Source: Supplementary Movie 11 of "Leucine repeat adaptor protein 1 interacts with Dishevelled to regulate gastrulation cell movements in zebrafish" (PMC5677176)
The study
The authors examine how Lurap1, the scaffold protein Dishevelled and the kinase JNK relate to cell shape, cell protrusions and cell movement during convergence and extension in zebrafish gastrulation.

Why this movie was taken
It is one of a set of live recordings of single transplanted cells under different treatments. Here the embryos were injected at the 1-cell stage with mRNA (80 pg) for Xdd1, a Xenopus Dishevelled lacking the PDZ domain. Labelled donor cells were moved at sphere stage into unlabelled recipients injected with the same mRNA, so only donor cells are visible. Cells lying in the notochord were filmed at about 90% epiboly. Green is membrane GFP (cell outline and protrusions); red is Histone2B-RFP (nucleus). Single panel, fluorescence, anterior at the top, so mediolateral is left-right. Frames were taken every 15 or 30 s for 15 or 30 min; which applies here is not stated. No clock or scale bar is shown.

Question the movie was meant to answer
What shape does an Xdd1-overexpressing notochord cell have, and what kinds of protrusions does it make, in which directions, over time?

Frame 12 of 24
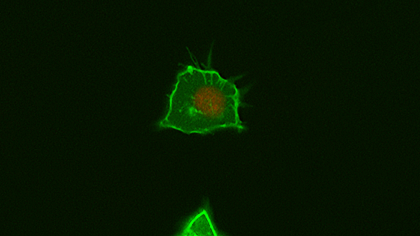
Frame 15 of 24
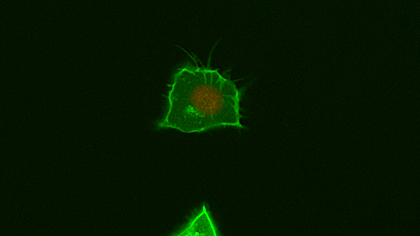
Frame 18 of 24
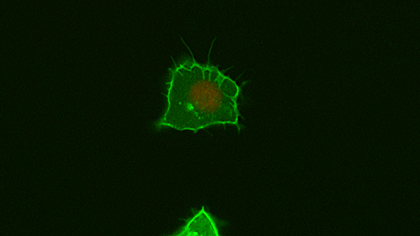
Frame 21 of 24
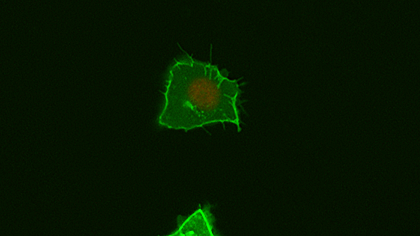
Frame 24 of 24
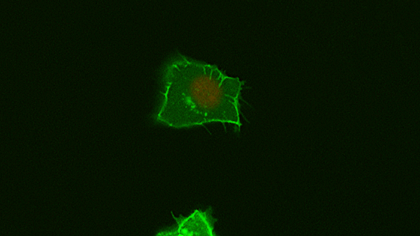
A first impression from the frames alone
The late posterior spikes may be retraction fibres left by an advancing rear edge, not new posterior-directed filopodia. Seen: fine spikes on the previously smooth posterior edge become distinct from about frame 16-18. Over the same frames that edge moves modestly anteriorly and flattens. By eye, the spike tips stay at nearly the same level while the edge recedes from them. The spikes also slant the same way rather than fanning out, and the nearby corner process swings posteriorly and carries a bright tip. Known: cells leave thin tethers at adhesion sites when an edge withdraws, and these lengthen because the cell body moves. Inference: some posterior spikes could be such tethers to neighbours. This matters because counting them as active protrusions would exaggerate how randomised protrusion is under Xdd1. The earlier notes call them filopodium-like growth and do not consider this reading.

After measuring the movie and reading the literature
One rear spike tether-like, another truly grows
In one altered fish embryo cell, one of two tracked rear spikes briefly lengthened as its base pulled away from a steady tip, while the other grew backward by itself, so the rear spikes cannot all be passive threads.

Three tests that would settle this cannot be run: tips against surrounding unlabelled cells, an actin or tip marker, and a second Xdd1-alone movie. What follows rests on one cell and two spikes.

The question is whether thin spikes at the rear of an Xdd1-overexpressing notochord cell are active protrusions or threads left as the rear withdraws. It matters because protrusion direction is one measure of lost polarity in this study.

The spikes are real. A, B and a corner process are clear in frames 16-24. The rear was not smooth before: faint spikes lie there in frames 1-8, followed by a blurred fringe until about frame 15. Some of the late appearance is probably better visibility.

Spike A is tether-like in one interval. In frames 20-24 its tip held within 0.6 px while its base receded 3.6 px, and the second labelled cell had no net axial movement. But in frames 16-20 A's tip moved 3.0 px anteriorly with its base (3.9 px), so it hardly lengthened. A also turned, and the edge beside it moved only 1.0 px in frames 20-24.

Spike B counts against the idea. In frames 16-20 its tip stayed level as the edge receded, but the second cell moved 2.0 px anteriorly, so relative to that reference B was already advancing. In frames 20-24 the edge was steady and the tip advanced 2-3 px posteriorly at every threshold. That meets the first reader's own refutation test. The corner process stayed level in frames 18-24 and is not decisive.

The second cell is a weak reference: distant, wandering by about 1 px, and moving sideways when A's tip did not. Anchoring of A is therefore inferred. A filopodium stuck at its tip would look identical in membrane GFP.

The best account is mixed: 1 of 2 spikes tether-like for part of the time, 1 of 2 extending. Ordinary pausing filopodia remain a serious rival.

No case was found in 5 other movies, but only 2 were followed in consecutive frames. A MZlurap1 rear spike clearly grew; Xdsh rear spikes seemed to travel with the edge. The wild-type, caJNK and Xdd1+dnJNK movies were only sampled.

In the passages, figures and supplements read, the paper counts filopodia and plots their angles without separating retraction fibres; Fig. 4i shows a cell with a largely smooth rear. The difficulty of telling such fibres from filopodia is already in print (PMC11081009). What remains is a modest scoring caution for this cell, partly refuted.

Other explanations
1. All ordinary filopodia that grow, pause or pivot (about 33%): fits B, A in f16-20, A's turning, faint spikes from f1, and active filopodia elsewhere on this cell. Against: A's fixed tip and receding base in f20-24, though a paused, adhered filopodium would look the same.
2. All retraction fibres (about 7%): A in f20-24 and B's level tip in f16-20 fit; B's later advance contradicts it, as does B's motion relative to the second cell.
3. Focus change as sole cause (about 10%): faint spikes in f1-8 and the blurred fringe before f15, A's shaft signal rising 12 -> 19 in f16-24. Likely contributes to the timing of appearance; does not easily explain opposite behaviour of A and B once both are sharp.
4. Stage drift: rejected as full cause, since nucleus, second cell, bases and tips moved by different amounts.

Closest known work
PMC11081009 (opened, passages): the nearest. States that retraction fibres are left behind the trailing edge or retracted protrusions, and that fibres and some filopodia can be hard to tell apart. Same ambiguity; differs in concerning migrasomes, not notochord cells or Dishevelled. What is left: one example in one Xdd1 cell, and the unproven caution about scoring directions.
PMC11871229 (opened; keywords returned no match, so only title and abstract seen): zebrafish mesoderm protrusion dynamics.
PMC10698254, PMC9023195 (not opened, abstracts): migrasomes on retraction fibres; the latter mentions zebrafish gastrulation.
PMC2910478, PMC3793869 (not opened, abstracts): filopodia mechanics including stationary ones; Dishevelled localisation in converging mesoderm.

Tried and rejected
Automatic search on A was unstable before f21; replaced by hand-seeded lines, which carry observer choice. No usable background landmarks: the green empty field correlates between frames but may be fixed illumination, and red mostly does not. Apex of the second cell rejected as a landmark because it changes shape; its body registration used with caution. First registration script failed. Microns not attempted: scale bar is from another crop. Positive control for growth: Movie 8 rear corner spike, tip y 176 -> 183 over f10-14 with edge 163 -> 166, about 4 px net. My first draft said both A and B lengthened by edge retreat in f16-20; dropped because A gained only 0.8 px then and B's tip advanced relative to the second cell.

